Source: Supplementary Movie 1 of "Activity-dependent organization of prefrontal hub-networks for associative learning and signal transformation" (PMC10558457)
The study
The authors image the dorso-medial prefrontal cortex (dmPFC) of awake, head-fixed male C57BL/6 mice on a running disk, over days of tone-and-foot-shock fear conditioning, and analyse how populations of neurons behave before and after learning.

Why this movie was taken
It is an example of the raw imaging, from one field of view on day 4, the day after conditioning; the caption calls the activity spontaneous. Excitatory neurons express the calcium sensor GCaMP6f (AAV, CaMKII promoter; brighter when calcium rises), viewed by two-photon microscopy through an implanted microprism, about 150–200 µm below the pial surface. Three panels show the same field: left, original GCaMP6f signal (gray); middle, baseline-subtracted signal (magenta); right, baseline-subtracted signal (magenta) over the baseline image (gray). No clock or scale bar is visible in the supplied frames; the study's mean imaging rate was about 9 frames/s, but this movie's playback speed is not stated.

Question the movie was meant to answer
Can calcium activity of individual dmPFC neurons be seen in this preparation, and where and when does it occur in the field?

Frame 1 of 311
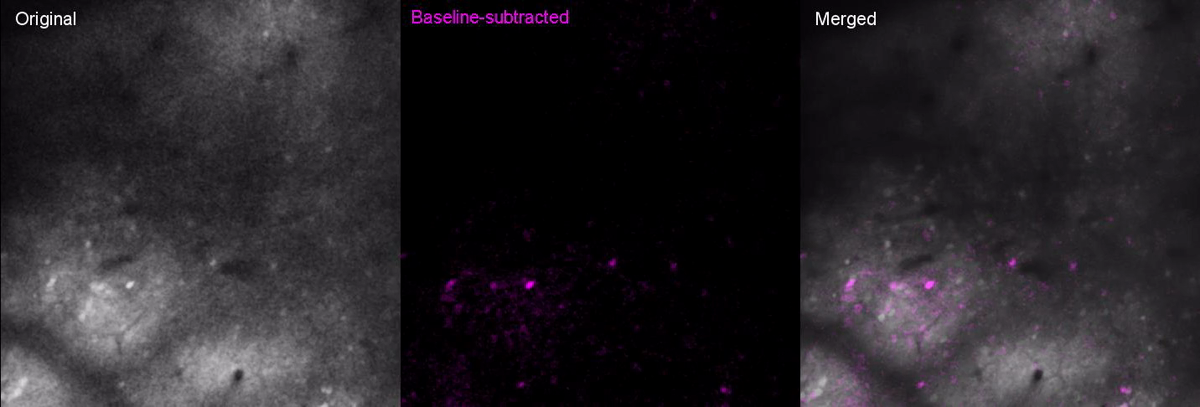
The tissue is a living sheet of dmPFC, seen through a microprism about 150–200 µm below the pia, a depth that probably falls in superficial layer 2/3. Its excitatory pyramidal neurons exchange local recurrent input and receive long-range input, for example from thalamus and amygdala. When such a cell spikes, voltage-gated channels admit calcium, GCaMP6f binds it and brightens within tens to hundreds of milliseconds, then fades over several hundred as calcium is cleared, so bursts outlast single spikes. One day after tone–shock conditioning, the recording asks whether single neurons can be resolved and when and where they fire without a reported cue.

At this moment activity is sparse. A few compact, probably somatic spots exceed their baseline, the strongest in the bright tissue beside a dark, vessel-like gap, with others at its flank and scattered beyond. Fainter speckle around them could be neuropil, meaning dendrites and axons, or noise. Resting brightness is not activity: the bright patch near the lower edge of the field shows little signal above baseline. The dark bands and holes are probably blood vessels, which lack sensor and shadow deeper tissue, so the quiet dim regions may be poorly labelled or poorly lit rather than silent.

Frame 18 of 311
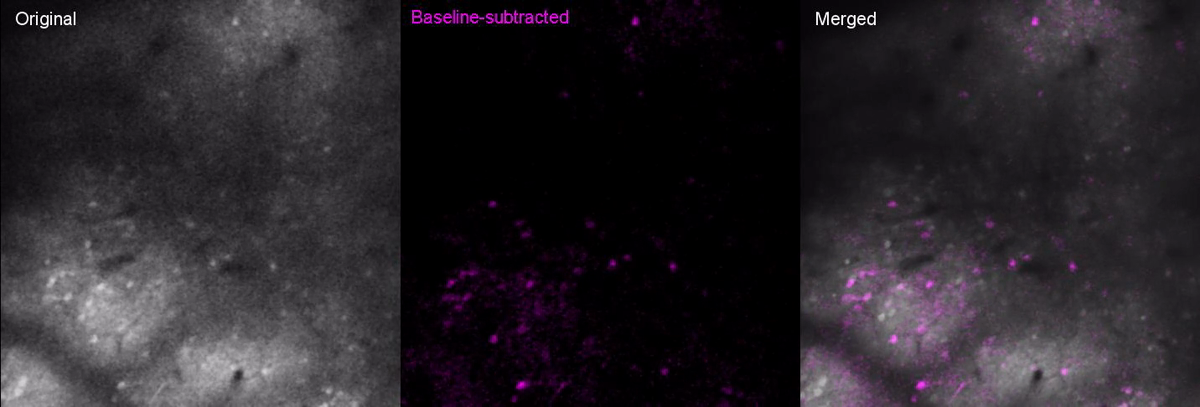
Pyramidal neurons at separate sites fire overlapping bursts rather than joining one wave: each probably fires on its own, loads calcium, then clears it through pumps and exchangers. The neuron that was strongest beside the vessel-like gap fades gradually. Meanwhile a neighbour deeper in the same bright tissue switches on by about frame 7 and then dims, and a cluster at the flank peaks around frames 9–12 before weakening. A cell near the lower border of the field roughly doubles its signal and is the strongest by frame 18. A compact spot also shines by then in the far upper patch, almost silent at the start, so activity is not confined to one cluster.

The flank cells' overlapping rise could reflect shared input or recurrent excitation, but a few cells cannot separate these from chance. The diffuse signal among the somata also strengthens by frame 18, perhaps neuropil activity, although a small focus shift could contribute. The bright patch near the lower edge, quiet in the first frame, contains a few intermittently active spots.

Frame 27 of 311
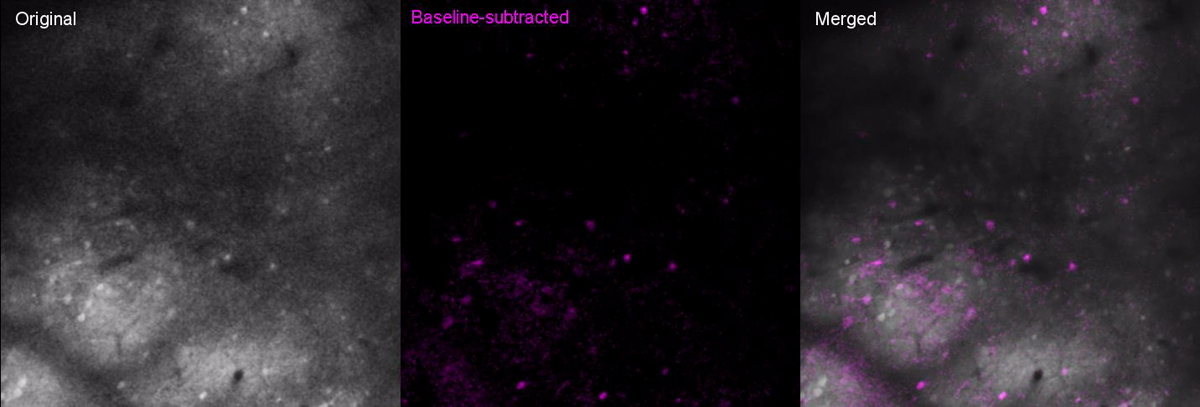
The active set of neurons turns over again: cells that were bursting clear their calcium while close neighbours load theirs. Beside a small vessel-like gap, one of two adjacent, probably somatic spots fades as its partner brightens by frame 21 and stays bright to frame 27. In the far upper patch, a second spot overtakes the earlier one around frames 24–25, and near the lower edge another cell lights up as its neighbour weakens. Both members of the vessel-side pair are resolved at once and nearby spots hold position, so sideways drift is unlikely to explain that exchange. Adjacent pyramidal cells therefore seem to follow separate time courses, probably because their synaptic inputs differ; inhibition between them is possible but untested.

Much of the flank cluster keeps fading, though a thin streak there strengthens by frame 23, perhaps a dendrite. Diffuse signal spreads into the lower corner by about frame 21, consistent with neuropil activity, but tissue movement through focus could do the same.

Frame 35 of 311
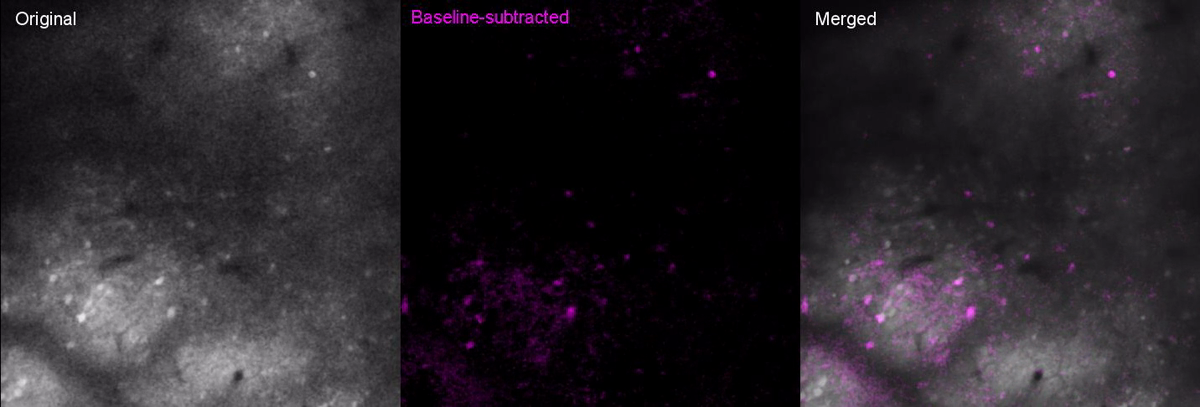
Firing now concentrates in the bright tissue below the vessel-like gap, where several pyramidal neurons load calcium in close succession while cells elsewhere clear theirs. An elongated spot on one flank strengthens around frames 30–32, a large, probably somatic neighbour rises most clearly by frame 34, and a cell on the opposite side, bright at rest but with little signal above baseline at frame 27, joins by frames 34–35. This last cell shows that a strongly labelled neuron can be quiet and then fire.

Diffuse signal among these somata also strengthens, consistent with denser dendritic and axonal activity; shared synaptic drive or recurrent excitation could explain the overlap, though a small focus shift could add to it. The staggered onsets argue against focus alone.

Meanwhile the vessel-side neuron and both lower-edge cells fade. In the far upper patch, the dominant neuron dims as another takes over by frame 34, so the turnover there continues in parallel.

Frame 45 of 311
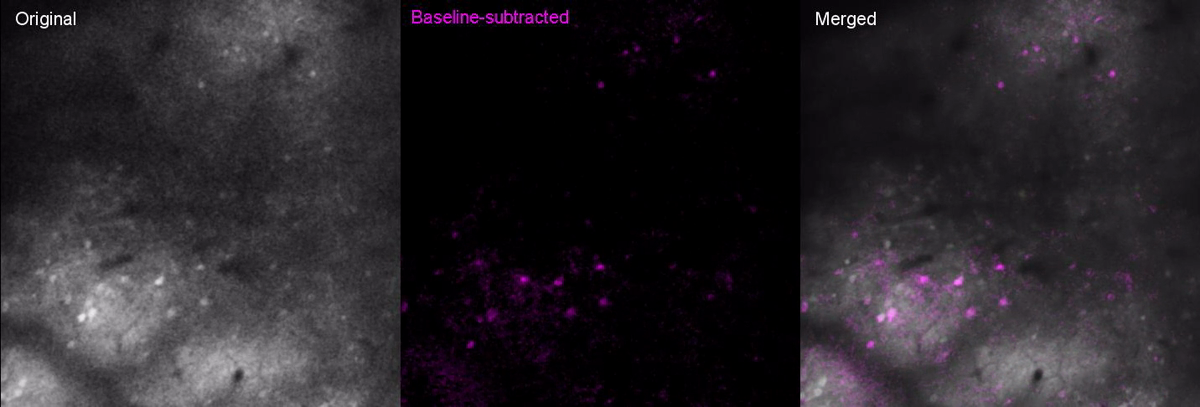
Firing in the bright tissue passes to new pyramidal neurons while the diffuse activity around them eases only slightly. The large flank neuron stays strong to about frame 40, then fades as its calcium is cleared. Just beyond it, a second cell brightens by frame 37, peaks near frame 40 and begins to decline. Below the vessel-like gap, a compact, probably somatic signal emerges from diffuse haze by frames 38–40 and persists, and another cell farther along the flank also strengthens. By frame 45 a previously quiet cell lights up beside the cell that is bright at rest, whose own signal weakens; its abrupt onset fits a fresh burst.

Haze thins a little among the somata but remains strong in the lower corner, so any input reaching the dendrites and axons probably continues while particular cells start or stop firing; that is a guess. New somata brighten while others fade, which a uniform focus shift cannot easily explain. In the far upper patch, the dominant neuron dims as a separate cell, barely visible at frame 35, rises from about frame 40, continuing the local turnover.

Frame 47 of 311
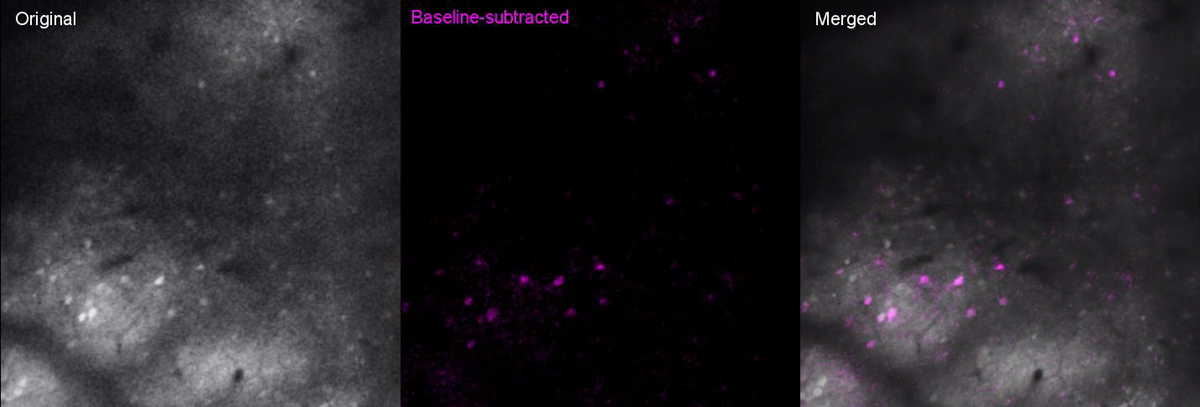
One pyramidal neuron starts a fresh burst while the network around it quiets. At the edge of the bright tissue, on the side away from the large flank neuron, a compact soma that was weak at frame 45 brightens at frame 46 and is among the clearer signals by frame 47. The gradual climb need not mean spikes added one after another: each displayed frame appears to average about five neighbours in time, so even one abrupt calcium entry would look like a ramp. A small spot also appears in the dim tissue between the two bright regions, so that zone is not wholly silent, though one frame is thin evidence.

Diffuse signal drops among the somata and in the lower corner, probably as dendrites and axons clear calcium. It drops over the large dark vessel too, which should hold no sensor, so part of the haze must be light from processes outside the focal plane. The two neurons below the vessel-like gap change little, while the flank cells and a pair in the far upper patch dim. Rising, steady and fading cells side by side argue against a uniform focus shift.

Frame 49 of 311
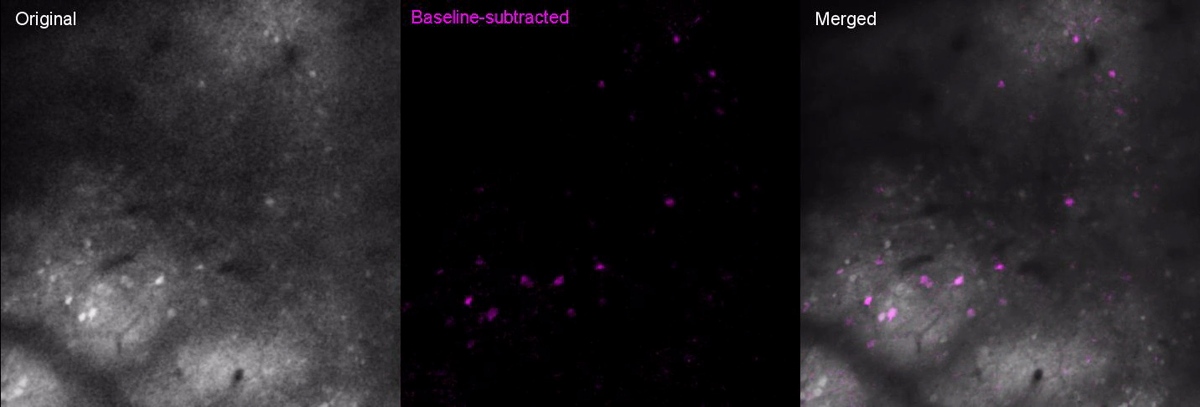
Two pyramidal neurons keep gaining signal while the surrounding network quiets further. The spot in the dim tissue between the two bright regions strengthens through frames 48 and 49 and now stands out in the original signal too. It is therefore probably a real, active soma, and weak resting fluorescence there does not mean silence. The soma at the edge of the bright tissue also keeps climbing to frame 49; with neighbouring frames averaged together, this slow rise cannot separate continued spiking from one recent burst.

Diffuse signal nearly vanishes from the baseline-subtracted view. In the original signal the bright tissue has dimmed by about 7% since frame 45 and the large vessel by about 12%, so much of the lost light probably came from dendrites and axons above or below the focal plane; blood vessels in such images are known to carry neuropil light (PMC5519560). Fixed structures keep nearly the same contrast, so a focus shift is not needed to explain the loss, though a small one remains possible. Thin processes also generally clear calcium faster than cell bodies, which could explain why somata outlast the haze. Of the pair below the vessel-like gap, one now dims and looks less compact, and the flank cells keep fading. The main far-upper cells change little.

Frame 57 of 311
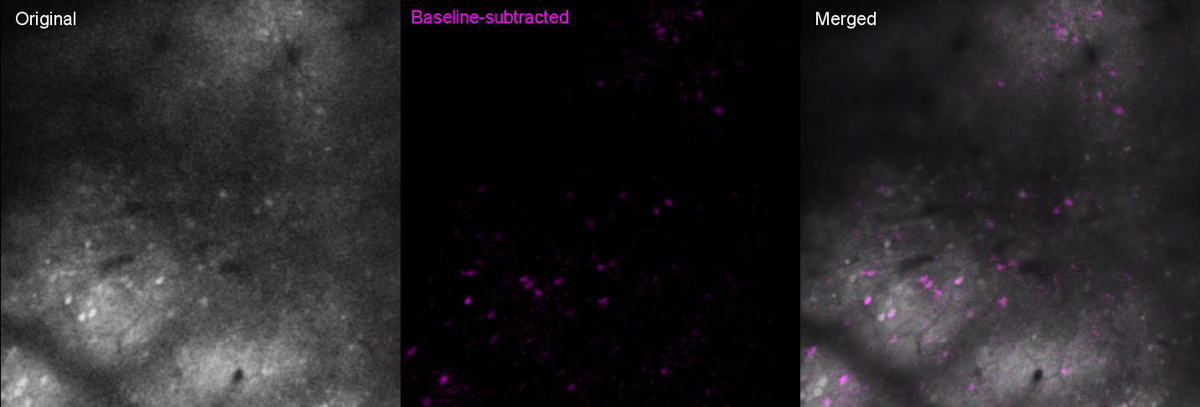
A focused phase of firing gives way to a broader, weaker one. The soma at the edge of the bright tissue peaks near frame 50 and then fades slowly, keeping most of its signal to frame 57, so it probably goes on spiking. The soma in the dim tissue dims from about frame 51 as a small neighbour appears beside it by frame 53. Below the vessel-like gap, the less compact member of the pair falls to about frame 51 and then resolves into two or three adjacent active spots. On the flank, a thin, elongated signal strengthens from frame 53, perhaps a dendrite.

By frames 56–57 diffuse signal returns almost together across the field. The original signal rises by roughly 2–6% in the bright, dim, far-upper and lower-edge tissue alike, and a few compact cells switch on in the lower corner and elsewhere. Input shared across the field, perhaps tied to arousal or running, could recruit dendrites and axons this way, but neither is shown; in mouse visual cortex, neuropil signals are likewise highly coherent across distances of at least 200 µm (PMC5519560). A fine vessel-like line loses about a tenth of its contrast, so a small focus shift may contribute, though the flank and dim-tissue onsets at frame 53 precede it.

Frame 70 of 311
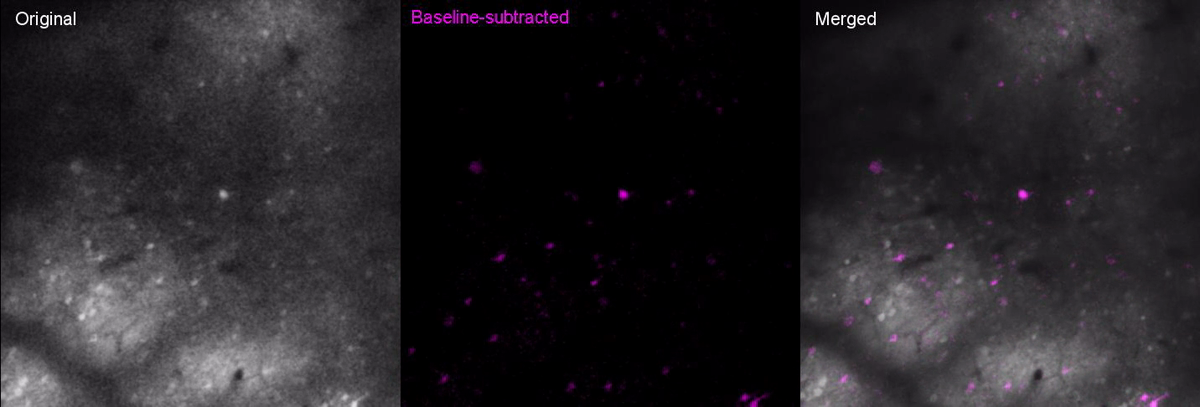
Strong firing narrows to a few cells while the weak, widespread activity ebbs unevenly. In the dim tissue, a pyramidal neuron close to the fading soma and its small neighbour rises from weak signal at frame 57 to strong signal by frame 61, then stays bright to frame 70. That plateau suggests repeated spiking replenishing calcium as it is cleared, though slow GCaMP6f decay may contribute. A second neuron, at the margin of the bright tissue, peaks around frames 61–66 and declines as another beside the vessel-like gap rises by frame 68; such staggered timing fits separate bursts.

The adjacent cells below the gap and the faint far-upper spots mostly subside. Diffuse signal, however, dips near frame 63 and swells again around frames 66–68 in the bright and dim tissue, so the shared rise fades in pulses rather than all at once. By frame 66 elongated, branched-looking signal appears beyond the lower-edge patch, possibly dendrites of an active neuron, or closely packed cells. A broader, fainter spot at the far edge of the bright tissue also persists, perhaps an active soma slightly out of focus.

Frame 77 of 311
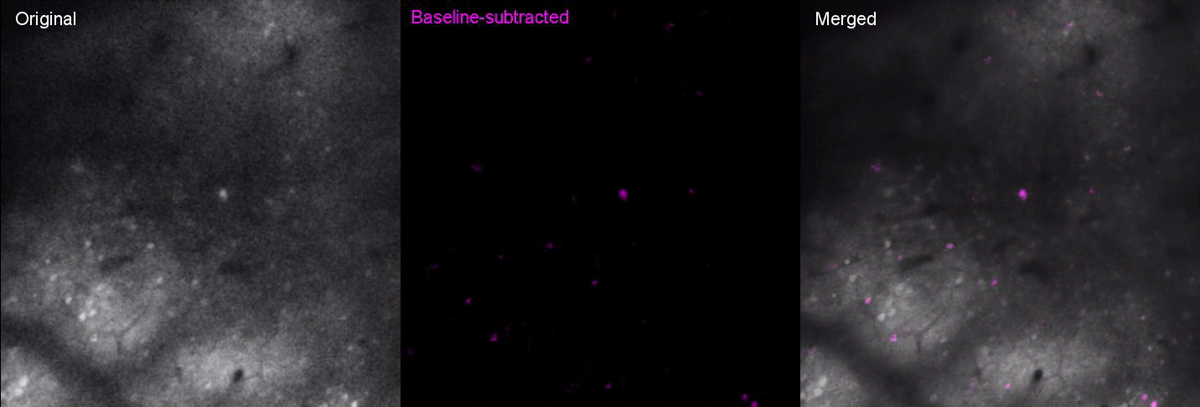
The network falls toward quiet as most active pyramidal neurons clear calcium with few new bursts to replace them. By frame 77 the neuron beside the vessel-like gap has nearly returned to baseline, the broad far-edge spot has weakened and most fine speckle is gone. One flank cell in the bright tissue goes against this trend, brightening around frames 72–73 before fading, consistent with a short burst. The soma in the dim tissue still dominates but dims slightly by the end, so its spiking has probably slackened.

Beyond the lower-edge patch, the elongated, branched-looking signal shrinks to two adjacent compact spots by frames 75–77. That favours two closely packed active cells, perhaps with dendrites that cleared calcium sooner.

Reduced shared drive could explain so widespread a decline, but thin vessel-like lines sharpen again as the haze falls, so a small focus shift may contribute. The flank cell's separate rise and fall suggests focus is not the whole explanation.

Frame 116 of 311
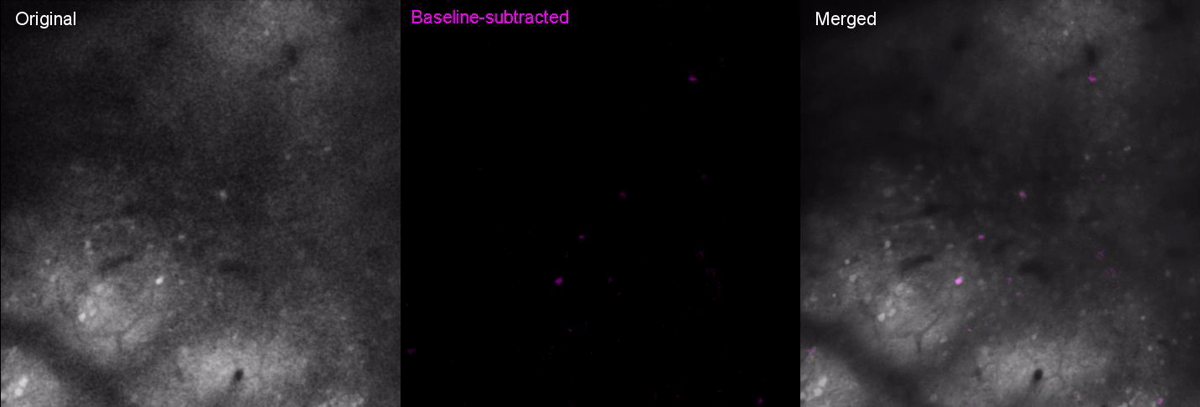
The network settles into a sparse state, out of which single pyramidal neurons still burst strongly. The two packed cells beyond the lower-edge patch clear their calcium by about frame 90, while signal within the patch itself rises briefly and fades. A soma between the dim tissue and the bright tissue switches on by frame 97. By frame 103 the elongated cell at the bright tissue's margin, which also fired around frames 30–60 and then sat near baseline, becomes the strongest signal again, probably through a rapid run of spikes. Its elongated outline may include a proximal dendrite. The cell dims through frame 116, as a separate cell lights up near a vessel-like hole in the far upper patch.

Diffuse signal stays low throughout, so this large burst occurs without an obvious neuropil surge, and widespread input is not needed to explain it. The long-active soma in the dim tissue fades over roughly 40 frames, more slowly than the margin cell seems to. That difference favours continued, dwindling spiking over slow sensor decay alone, although calcium clearance can differ between cells.

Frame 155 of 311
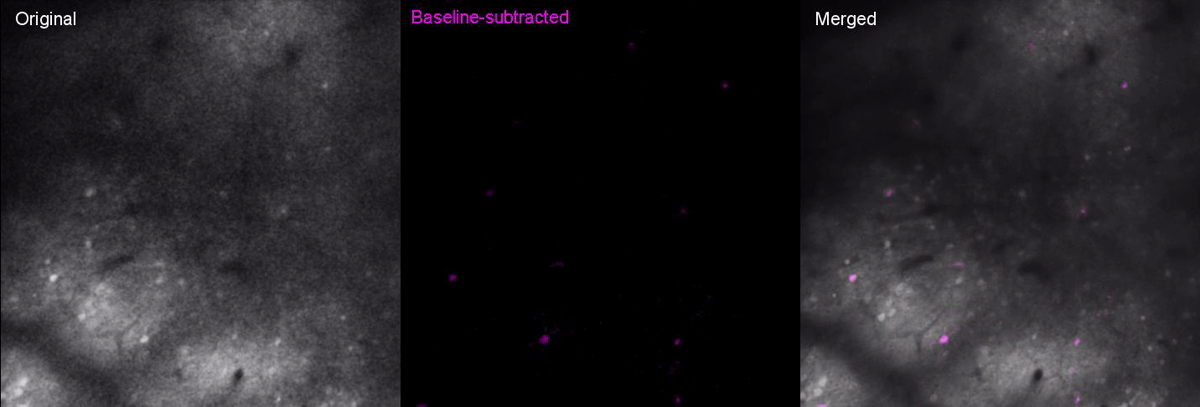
The network stays sparse, and single pyramidal neurons take turns carrying its strongest signal. As the margin cell clears its calcium, a neighbour just beyond it, faintly visible at rest, bursts by frame 129, stays strong to frame 135 and is almost back to baseline by frame 149. The lead then passes to a cell at the near edge of the lower-edge patch around frame 142, to one on that patch's opposite side by frame 149, and to one at the lower border of the bright tissue by frame 155. These jumps between separated cells do not look like a spreading wave; mostly independent inputs could explain them, and one pass cannot show a repeatable sequence.

Durations also differ: a far-flank neuron, already active at frame 142, strengthens and remains bright to frame 155, probably through continued spiking. By then weaker cells light up in the far upper patch and the dim tissue, so activity is again widely scattered, without a clear neuropil surge.

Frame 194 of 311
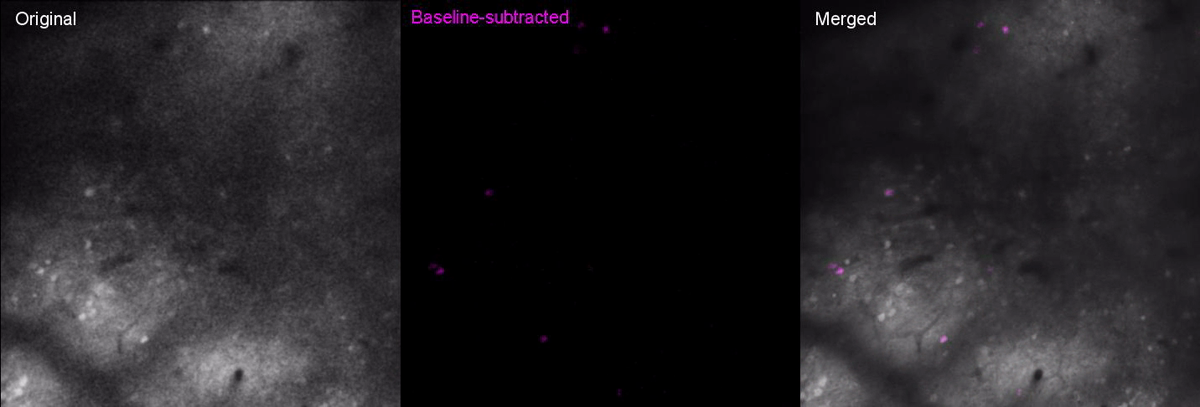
A few pyramidal neurons hold calcium high for long stretches while others around them fire brief, separate bursts. The neuron at the lower border of the bright tissue stays active throughout, weakening late, and a resting-bright cell at the upper margin holds a fainter, steady signal. Repeated spiking probably sustains both, since one burst's decay should not stay so level, though a poor baseline estimate could mimic the fainter one.

The scattered cells active at frame 155 mostly fade by frame 168. A cell between the bright tissue and the lower-edge patch bursts by frame 161 and clears by frame 175. Nearer the bright tissue, one soma is active around frames 168–181, then an adjacent one by frame 187. The border cell's neighbour fires only briefly near frame 175, so adjacent cells need not share a time course.

On the far flank, a new neuron peaks near frame 187; by frame 194 its signal resolves into two adjacent spots as far-upper cells switch on. Diffuse signal stays low, so strong neuropil recruitment remains unnecessary.

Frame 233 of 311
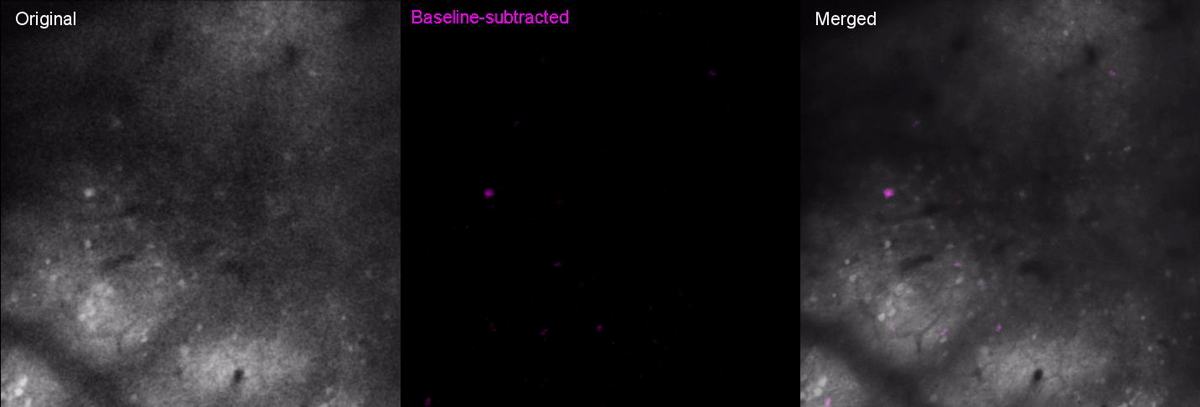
The network nearly falls quiet, lights up briefly at scattered sites, then returns to single-cell bursts. By frame 201 the flank pair and the sustained border neuron have largely cleared their calcium. By frame 207 several separated pyramidal neurons are active together: one beside the vessel-like gap is strongest, with others at the upper margin, in dim tissue and at the near edge of the lower-edge patch. Shared input could recruit them without visible neuropil haze, but chance overlap is equally possible. Most fade by frame 220, the vessel-side cell more slowly than some.

A neuron between the bright tissue and lower-edge patch then rises from weak signal at frame 220 to a strong burst at frame 227, and has mostly cleared by frame 233. A cell across the large dark vessel also becomes active by frame 227. The resting-bright upper-margin neuron almost reaches baseline around frame 220, then becomes the strongest by frame 233; that swing indicates real activity, making baseline error alone an unlikely explanation for its earlier signal.

